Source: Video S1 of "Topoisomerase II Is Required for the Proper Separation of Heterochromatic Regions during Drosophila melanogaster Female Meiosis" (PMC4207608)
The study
The authors use RNAi to lower the level of Topoisomerase II (Top2), an enzyme that cuts DNA to resolve entanglements, in the female germline. The matαGAL driver switches the RNAi on from about stage 3 of oogenesis (mid-prophase), after the ovarian mitotic divisions. They then examine chromosomes and spindles in oocytes during meiosis I.

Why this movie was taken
It is the live-imaging part of their examination of the meiotic spindle, alongside fixed oocytes. It shows one living Top2 RNAi/matαGAL oocyte, injected with rhodamine-conjugated porcine α-tubulin (shown in blue) and the DNA-labelling dye OliGreen (shown in white). Single panel; each frame is a confocal projection of a Z-stack of 10 slices 1 µm apart, with a 100X objective. The printed clock runs from 0.00 to 145.08 min over 165 frames, slightly under a minute apart on average; playback is 5 frames per second. No scale bar is visible in the frames supplied.

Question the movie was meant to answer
In a living oocyte with reduced Top2, does a spindle form, what shape does it have over time, and how does the DNA behave?

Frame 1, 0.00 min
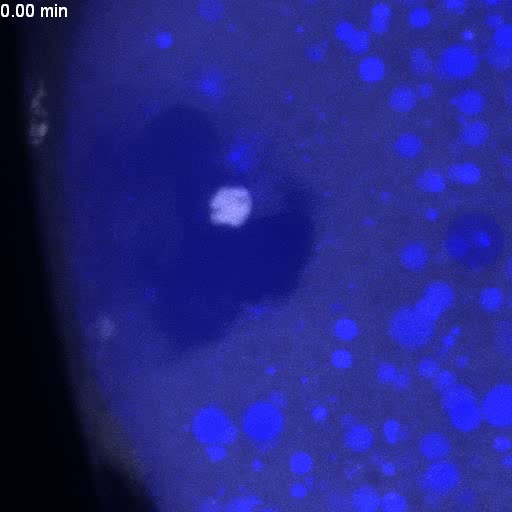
This is a late-stage *Drosophila* oocyte, and its chromosomes are packed into one compact karyosome, the solid OliGreen-labelled mass. The large rounded bodies in the surrounding cytoplasm are probably yolk granules, and the faint DNA patches along the cell edge are probably follicle cell nuclei. Normally, the nuclear envelope breaks down and the chromosomes themselves organise microtubules, without centrosomes. Motor proteins then bundle these microtubules into a tapered, bipolar spindle, and the oocyte arrests in metaphase I until ovulation. Homologues must come apart at meiosis I, including any DNA entanglements between them, which Top2 can resolve by passing one duplex through another. Here the RNAi lowers Top2 from mid-prophase, after the germline mitoses, so the movie tests whether chromosomes with less Top2 can still build and keep a bipolar spindle, and whether they stay together.

The oocyte has no spindle yet: no tubulin fibres surround the karyosome, which is roughly round with small notches. The nuclear territory is still sharply bounded, but its outline is lobed, and it stands out because it lacks the cytoplasm's diffuse OliGreen haze. Tubulin itself is already about as strong inside it as in the nearby cytoplasm. The envelope is therefore probably already leaky to tubulin while still holding back larger, dye-binding material. In other species, envelope breakdown also begins with a leaky phase before the membrane ruptures (PMC7028370). A tubulin-rich patch sits in the cytoplasm just beside the karyosome.

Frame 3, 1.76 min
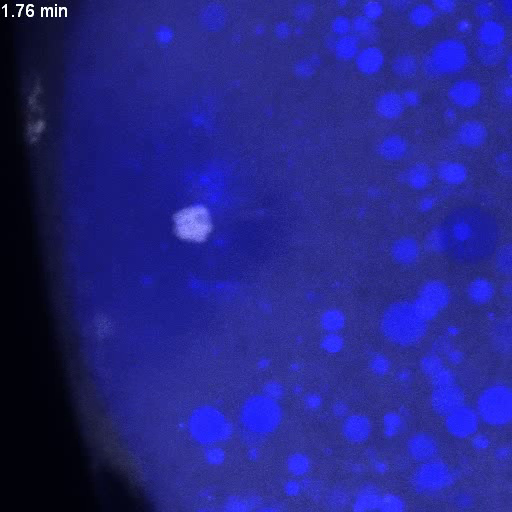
The oocyte's nuclear envelope is now rupturing, which strengthens the suggestion that it was already leaky. The sharp, lobed border of the nuclear territory blurs, and the cytoplasm's diffuse OliGreen haze spreads in, making up about half of its deficit in under two minutes. Tubulin, which was not visibly excluded before, rises slightly inside and outside alike. A zone still poor in the haze remains toward the cell edge, where nucleoplasm is probably still mixing in. A change of focus is a weaker explanation, because the karyosome and nearby yolk granules stay crisp.

The karyosome shifts toward the cell edge, much farther than the yolk granules drift. With no fibres visibly attached to pull it, it is probably carried by flow as the nucleus collapses. It remains one compact mass, slightly more angular and with a small notch, so the chromosomes hold together.

The tubulin-rich patch beside the karyosome moves with the collapsing nucleus, grows, and now abuts the chromosomes on one side. It was there before rupture, so it could be membrane-associated tubulin rather than new microtubules. No spindle is recognisable yet.

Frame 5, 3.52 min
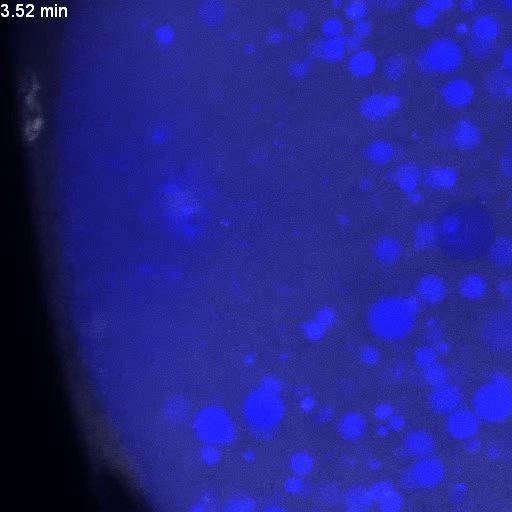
The oocyte keeps mixing its former nuclear contents into the cytoplasm: the zone lacking the OliGreen haze beside the cell edge nearly fills, which supports nuclear envelope breakdown rather than a folded nucleus. Tubulin is now slightly stronger in the former nuclear space than around it, by less than a tenth. In *C. elegans* oocytes, free tubulin also concentrates there at breakdown, probably because yolk and organelles stay out (PMC11222656).

The karyosome most likely moves out of the imaged depth, rather than decondensing or dispersing. Its OliGreen signal has shifted further toward the cell edge and become faint within the first minute, and by 3.52 min no distinct mass remains. No chromatin threads are left, only one tiny, weak OliGreen-positive speck that cannot be identified as a chromosome. The DNA along the cell edge stays visible, so the dye has not generally faded. Cytoplasmic flow could be carrying the karyosome, and nearby yolk granules also drift toward the edge, but a slight refocus could contribute.

The tubulin-rich patch also shifts edgeward and is irregular with brighter spots, without fibres or poles. When the karyosome was last faintly visible, the patch lay beside it rather than around it. It could be early microtubules or remnant membrane. With the chromosomes out of view, spindle assembly cannot be judged here.

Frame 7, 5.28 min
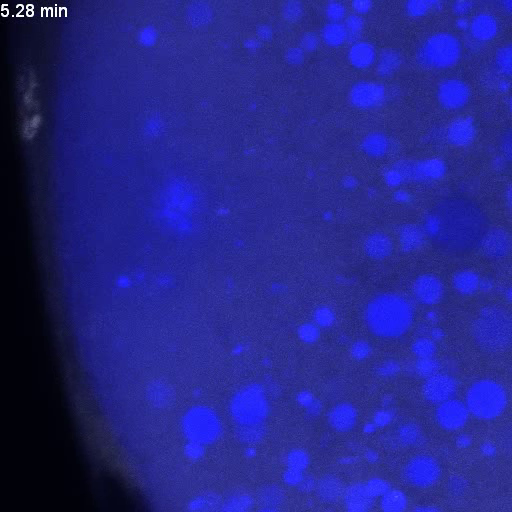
The oocyte is concentrating tubulin at a site close to where its chromosomes were last seen, but this is not yet shown to be a spindle. The irregular patch left after envelope breakdown becomes fuller, rounder and more strongly labelled by 5.28 min, its extra tubulin rising by about half, while most of the surrounding cytoplasm changes little. Local enrichment fits new polymer better than free tubulin, which should spread evenly. Clustered membrane remnants, or the patch moving into focus, remain possible, because it still has no resolvable fibres or poles.

The karyosome is still not distinct. A faint pale OliGreen haze lies within the patch at first and is largely lost by 5.28 min. It is unlikely to be the chromosomes: just before they left view, the karyosome was a separate spot beside this patch, which already had its own haze. Dye bound to membrane or RNA is a likelier source, so the chromosomes' place relative to the tubulin is not known here.

Yolk granules keep drifting, several of them toward the cell edge and farther than the patch, so cytoplasmic flow continues. The last OliGreen-poor zone becomes less distinct as nuclear contents keep mixing in. Whether reduced Top2 affects spindle shape cannot yet be judged.

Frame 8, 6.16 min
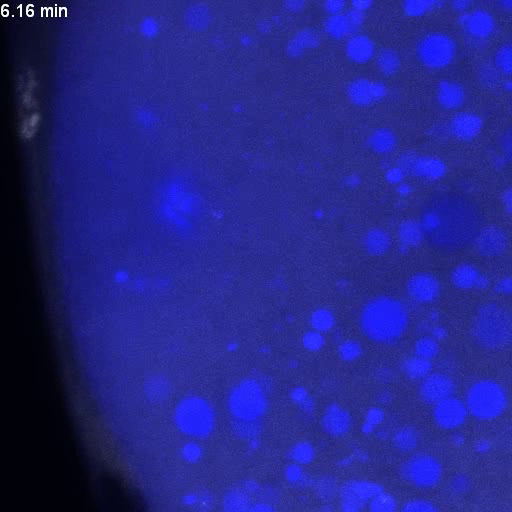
The oocyte keeps its tubulin cluster in place but has not shaped it into a spindle. The patch stays about as large and as strongly labelled as a minute ago. It looks slightly more lobed, with uneven density inside, but it has no clear long axis, fibres or tapered poles. Its persistence fits early, unbundled microtubules near the chromosomes, though clustered membrane remnants are still possible, since a smaller patch was already there before the envelope ruptured.

The patch hardly moves, while nearby small granules and the larger yolk granules shift visibly, many toward the cell edge. Neighbouring granules also move by different amounts, and one pair changes its orientation, so the cytoplasm is flowing locally rather than the whole oocyte sliding. The patch may be held by surrounding structure, or may simply lie in slower cytoplasm.

No distinct OliGreen-labelled karyosome has returned, while the DNA at the cell edge remains visible. The chromosomes were last seen beside this patch, not inside it, so nothing here shows that it surrounds them, and no effect of reduced Top2 can be read yet.

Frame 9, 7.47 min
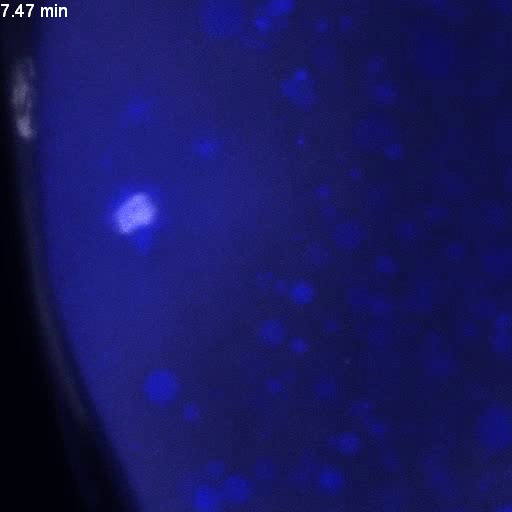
The oocyte has kept its chromosomes together through envelope breakdown, and tubulin is now concentrated around them. The karyosome returns as a single, strongly OliGreen-labelled, blocky mass with no separate fragments. A tubulin halo surrounds it, and a short, tapered wedge extends from a shallow notch on one side. This fits chromosomes promoting microtubule assembly, with motors perhaps starting to gather some of the microtubules into a pole. There is no matching projection opposite and no resolvable fibres, so this is not yet a bipolar spindle.

The set of yolk granules in view changes abruptly, so the imaged depth has shifted. The karyosome's return, and perhaps the wedge, therefore reflect a new view rather than rapid assembly. This supports the earlier view that the karyosome had only left the imaged depth, but a depth change, more than cytoplasmic flow, now best explains that loss. The earlier tubulin patch lay farther from the cell edge, so it may be another part of this assembly or separate material.

One-sidedness this early cannot be attributed to reduced Top2.

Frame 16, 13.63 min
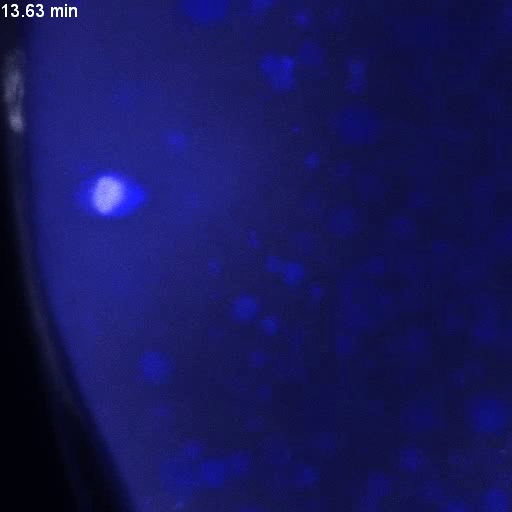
The oocyte is building a tapered microtubule array around its chromosomes. The wedge beside the karyosome persists, broadens and becomes much richer in tubulin, most clearly from about 9 to 11 min, while nearby yolk granules do not brighten. After that its signal is close to the display's ceiling, so further gain would be hidden. This fits local polymerisation and bundling, and makes it unlikely that the wedge was only an effect of the new view. A shorter, weaker point now appears opposite it, facing the cell edge, so a second pole is probably starting. The array is lopsided but approaching bipolar, with no separate fibres resolved.

The wedge swings by roughly 70 degrees, from pointing along the cell edge to pointing into the cytoplasm, mostly by 11 min. The karyosome's long axis turns the same way but less than half as far. The chromosomes may therefore be turned partly by the array, but most of the swing is probably the microtubules being remodelled or sliding around the chromosomes. Their drift toward the edge resembles that of a nearby granule, so flow probably carries them.

The karyosome becomes a smaller, smoother oval without fragments. Reduced Top2 has not prevented microtubule assembly here.

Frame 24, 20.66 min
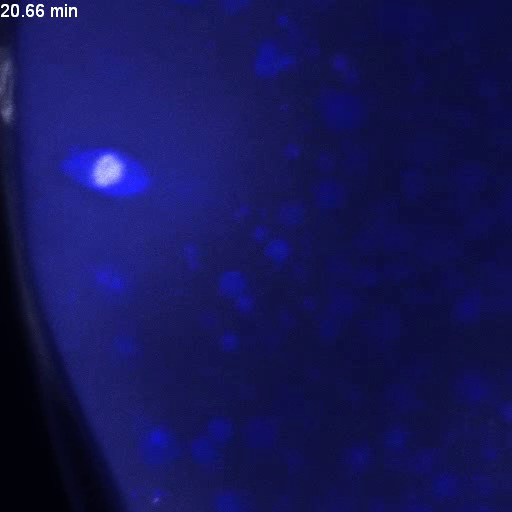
The oocyte has now built a bipolar spindle despite its reduced Top2. The weak point facing the cell edge grows into a second, tubulin-rich half, nearly matching the inner wedge by about 17 min, and the whole array is a clear lens by 18 min. Most of the lengthening comes from this outer half, while the inner half extends only a little, so the earlier lopsidedness was probably just a stage of assembly. Motors probably slide and bundle the new microtubules into opposed halves, although both ends are still fairly blunt.

The karyosome now lies near the spindle's middle as one compact mass, without fragments or projections. This fits balanced forces from the two halves, with homologues still held together. It looks slightly smaller and rounder, through compaction or rotation.

From about 18 to 20 min the spindle tilts and the karyosome tilts with it, supporting a physical link between them. A faint tubulin patch that appears nearby has no visible DNA; it is probably a cytoplasmic body entering the imaged depth.

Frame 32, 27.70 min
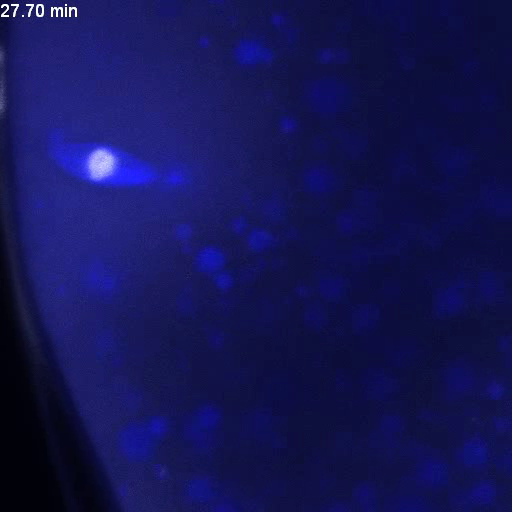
The oocyte's bipolar spindle is maturing: both ends taper, and the array becomes longer and slimmer around the chromosomes. The outer half narrows first, by about 24 to 25 min. The inner half then loses its blunt end and extends to a point, mostly between 25 and 27 min. This fits motors sliding microtubules outward and gathering their ends into poles; in fly oocytes, minus-end-directed Ncd helps focus poles without centrosomes. Some of the sharpening could come from the spindle tilting into the imaged plane.

A small tubulin-rich body becomes distinct just beyond the inner pole, where only faint haze lay before. It may be microtubules not yet drawn into the pole, or a granule coming into focus. Another small, faint body rides beside the outer tip. It is clearly separate at 26 to 27 min and then overlaps the tip, making that pole look bent, so the bend is probably not poor pole focusing.

The karyosome stays near mid-spindle as one rounded mass, without stretched threads. Reduced Top2 has therefore not blocked pole formation here, and the homologues show no visible separation.

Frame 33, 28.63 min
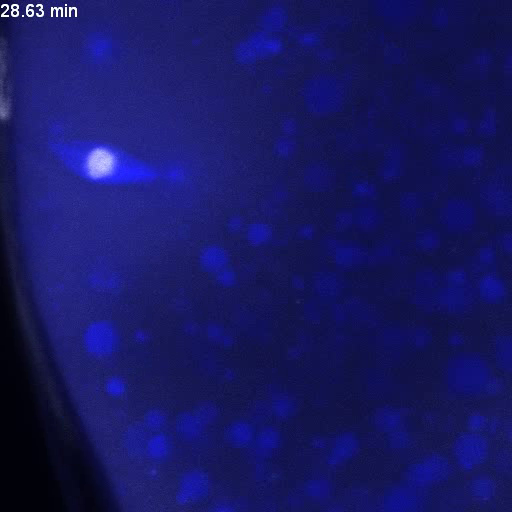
The oocyte's spindle holds steady across this minute: it remains a tapered, bipolar lens at the same place and angle, with the karyosome still one rounded mass near its middle and no DNA drawn out toward either pole. Reduced Top2 has therefore not destabilised the spindle or the chromosomes' position here.

Many yolk granules come into view at once across the cytoplasm while a few familiar ones barely move, so the imaged depth has probably shifted, as it did near 7.5 min, rather than the cytoplasm having streamed. The spindle's slightly slimmer, weaker tubulin signal could come from the same shift and need not mean microtubule loss.

The outer end now looks like a straighter taper, and the small, faint tubulin body beside it is again resolved as separate from the tip. The body beyond the inner pole also stays in place, which favours material loosely associated with the spindle over a passing granule.

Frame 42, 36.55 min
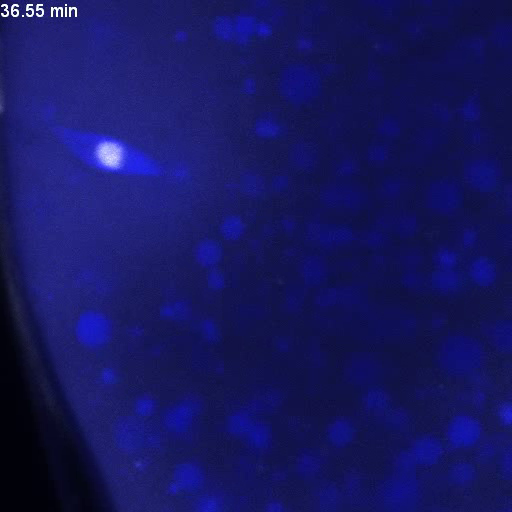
The oocyte keeps a stable bipolar spindle while adjusting its shape. The outer half becomes straighter, slightly longer and more pointed, so the two halves are now more evenly matched, with the karyosome close to the midpoint. This fits motors still bundling and sliding microtubules toward the poles. Some of the change could come from tilt, because the outer half swings and remains weaker in tubulin than the inner half.

The karyosome's outline shrinks by about a fifth, mostly after 33 min, and changes from nearly round to slightly oval. The chromosomes may be packing more tightly or rolling to show a narrower face; they do not dim, so focus loss is less likely.

From about 33 to 35 min the karyosome and spindle also move slightly inward, while nearby yolk granules keep drifting toward the cell edge. Simple carriage by the local flow therefore no longer explains the spindle's movement; it may be anchored differently or lie in a separate current.

The tubulin-rich body beyond the inner pole stays close to the tip but weakens, leaving it unclear whether it is losing microtubules or leaving the imaged depth.

The chromosomes remain one compact mass without threads toward the poles. With reduced Top2, this spindle still holds its shape and shows no anaphase-like separation.

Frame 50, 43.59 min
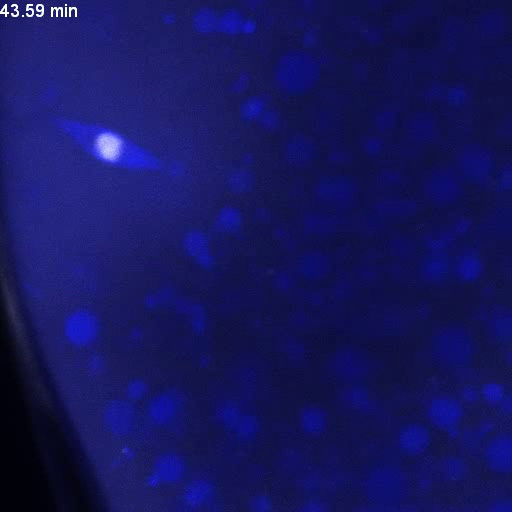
The oocyte is now holding its spindle close to a steady state. The spindle keeps nearly the same length and its two tapered ends, with only a slight tilt. In spindles generally, such constancy reflects continuous tubulin turnover balanced by motor forces rather than fixed microtubules, but this movie cannot show that turnover directly. The karyosome stays compact near the midpoint, and its small changes in outline probably reflect rotation. No DNA is drawn toward either pole, so the reduced Top2 has still not visibly disturbed this metaphase-like arrangement.

The chromosomes and spindle shift together along the cell edge, while many yolk granules also move toward it. Part of this drift is probably the whole oocyte moving, because its border shifts too, but the spindle's lack of edgeward movement supports the earlier view that it is not simply carried by the surrounding flow. The faint tubulin body beyond the inner pole keeps close to that tip, favouring a loose association, whereas the one beyond the outer pole moves slightly away and is probably separate.

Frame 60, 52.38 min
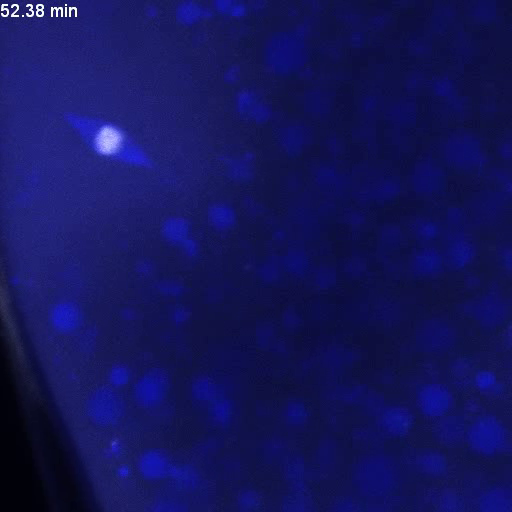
The oocyte keeps its bipolar spindle, which becomes modestly slimmer and about a tenth shorter, mostly between about 45 and 50 min. The length fluctuates between time points, so this is not a steady collapse. Some microtubules may be lost or drawn in more tightly as motors focus the poles. Tilt out of the imaged plane could also shorten the spindle, and its axis does rotate slightly. Both ends stay sharply tapered.

The karyosome remains one rounded mass at mid-spindle, now bulging slightly beyond the narrowed microtubule array. Its weakly elongated outline turns by roughly 35 degrees, much more than the spindle does, so the chromosomes are probably rolling within the array. No DNA stretches toward either pole, so nothing suggests anaphase or homologue separation with reduced Top2.

The tubulin body beyond the inner pole fades until barely detectable by about 50 min. It has either dispersed or left the imaged depth, and nothing shows it being absorbed into the pole. Yolk granules continue drifting toward the cell edge while the spindle gets no closer to that edge, again suggesting anchorage or a slower local current.

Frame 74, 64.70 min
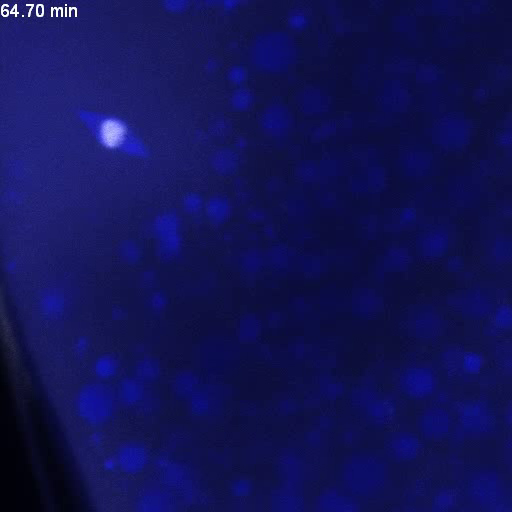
The oocyte's spindle stays bipolar and tapered but is probably contracting. It shortens by nearly a fifth, mostly after about 58 min. The inner half shortens first, by about 62 min, and the outer half follows between about 63 and 65 min, leaving them nearly equal around the centred karyosome. This extends the shortening seen earlier. Microtubule loss at both ends, or less outward sliding relative to inward, pole-focusing forces, could cause it. Loss of one pole is unlikely, because both halves end shorter and both stay pointed. Tilt out of the imaged plane would also shorten both halves, though their staggered timing fits a simple tilt less well. In normal fly oocytes the spindle contracts after the chromosomes gather at its middle (PMC2615114), so this may be ordinary maturation toward metaphase I arrest.

The karyosome remains one compact mass, slightly oval at an oblique angle to the spindle. No DNA is drawn toward either pole, so the shortening is not accompanied by visible homologue separation, and it cannot be assigned to reduced Top2 from one oocyte.

Yolk granules move edgeward, and one apparent large granule resolves into two, probably overlapping bodies sliding apart in the flow. The oocyte's border shifts the same way while the spindle does not, further supporting anchorage or a separate local current.

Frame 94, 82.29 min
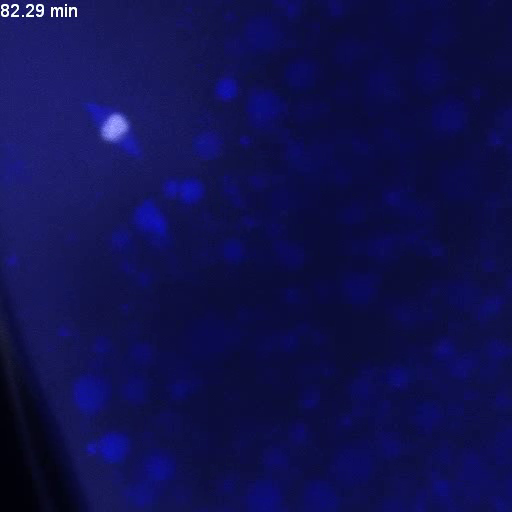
The oocyte is mostly maintaining its spindle: both halves stay tapered and nearly equal around the central karyosome. The shortening reported earlier slows to a few percent and fluctuates, so the spindle is not progressively collapsing. The inner half does become thinner and weaker in tubulin, mainly after about 76 min. This could mean modest microtubule loss or tighter bundling, but that half tilting away from the imaged depth would look the same.

The spindle turns by roughly 10 degrees, mostly by 71 min. The karyosome's long axis turns the same way but by nearly 40 degrees, mostly between about 67 and 77 min, going from oblique to almost square across the spindle. Chromosomes and microtubules are therefore not turning as one rigid unit; the chromosome mass probably rolls or rearranges within the array until it lies like a plate across it. Nearby yolk granules move farther than the spindle and shift relative to one another, so local flow may help turn the spindle, though uneven microtubule forces are also possible.

The chromosomes remain one compact oval without threads toward either pole. More than an hour after becoming bipolar, this spindle with reduced Top2 still shows no visible homologue separation, consistent with the normal metaphase I arrest. Wild-type spindles imaged with these labels also stayed stable for over an hour (PMC3154956).

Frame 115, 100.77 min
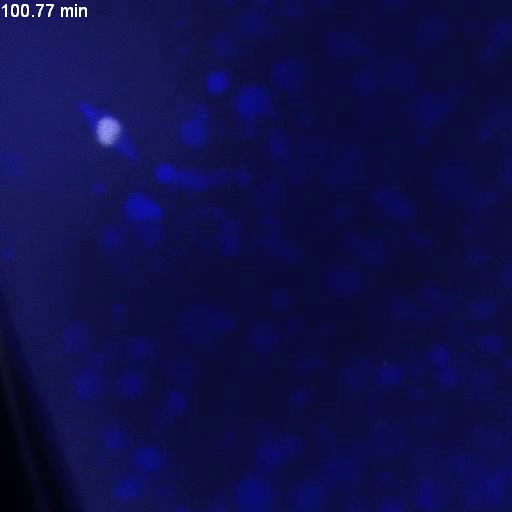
The oocyte is still holding its metaphase-like spindle, and the earlier contraction has stopped. Pole-to-pole length and tilt each rise modestly, most clearly between about 86 and 96 min, and then return close to where they began. Both halves stay tapered and the karyosome remains near the midpoint, so forces from the two halves appear balanced on average. The inner half remains weaker in tubulin. The outer end looks slightly thicker and richer in tubulin only at the end, too briefly to call pole remodelling.

The karyosome's long axis turns by roughly 35 degrees, from across the spindle to more oblique, within a few minutes after about 95 min. The spindle turns back by less than 10 degrees over the same few minutes. The chromosomes therefore reverse most of their earlier turn and are probably rolling or rearranging within the microtubule array, which is not entirely rigid. They still form one mass without threads toward the poles, so reduced Top2 has brought no visible homologue separation.

The spindle shifts about as far as the oocyte border, so most of its movement is probably whole-cell drift. Near the inner pole, one rounded yolk-like body gives way to a streak by about 95 min, probably granules strung out by local flow or new material entering the imaged depth.

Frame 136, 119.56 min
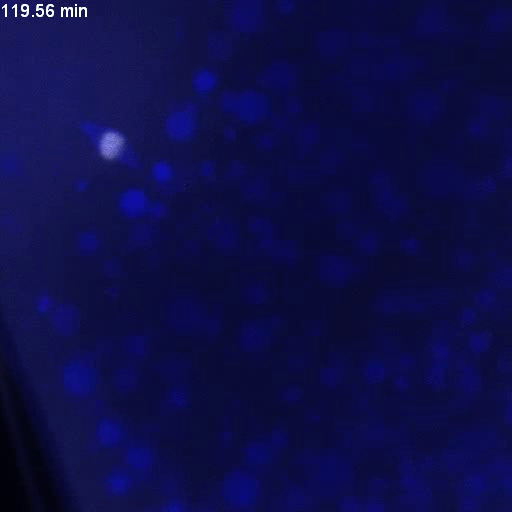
The oocyte keeps a bipolar, metaphase-like spindle, but the pause in contraction may not have been lasting. The spindle shortens by somewhat more than a tenth, mostly after about 113 min, and both halves shrink. The tubulin signal also weakens, more in the inner half. This fits gradual microtubule loss or less outward sliding. However, the karyosome's OliGreen signal dims by about a sixth from about 106 min while nearby granules stay strong, so the spindle may instead be tilting or leaving the imaged depth.

The spindle turns by about five degrees by 107 min, then keeps roughly that angle. It also reverses its long drift and now moves back along the cell edge, with only a slight inward component, while the oocyte border and many granules move edgeward. Whole-cell drift therefore cannot explain this movement; a local current or cytoskeletal forces could.

The karyosome stays central as one oval mass, with no DNA stretched toward either pole. Reduced Top2 has still brought no visible homologue separation. The streak near the inner pole breaks into separate small bodies that mostly fade, favouring granules strung out by flow.

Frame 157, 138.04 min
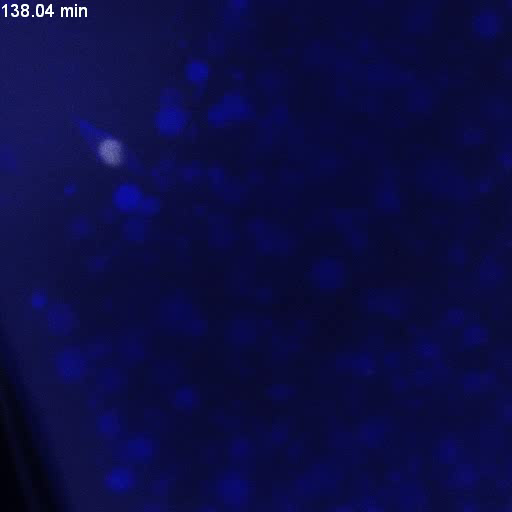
The oocyte still has an elongated spindle, and its length first falls further and then recovers. Until about 130 min the contraction continues, mainly through the inner half, which also loses tubulin signal. The outer half then draws out, slightly at first and clearly after about 134 min, so the spindle ends longer than it began this interval. Steady collapse through microtubule loss is therefore unlikely; fluctuating assembly and sliding, or tilt in and out of the imaged depth, fits better.

The karyosome now lies closer to the visible inner end. Unequal forces from the two halves could displace it, but the inner half is so weak in tubulin that its true pole may be out of view, making the asymmetry uncertain. The karyosome keeps moving slowly along the cell edge while nearby granules move edgeward, so simple flow does not explain its motion. Its long axis also turns by roughly 30 degrees, mostly before 128 min, toward the spindle axis, again without a matching turn of the spindle.

The chromosomes remain one compact oval, without threads or separating masses. Their OliGreen signal fades steadily, probably through bleaching or focus loss rather than decondensation. With reduced Top2, homologue separation is still not visible.

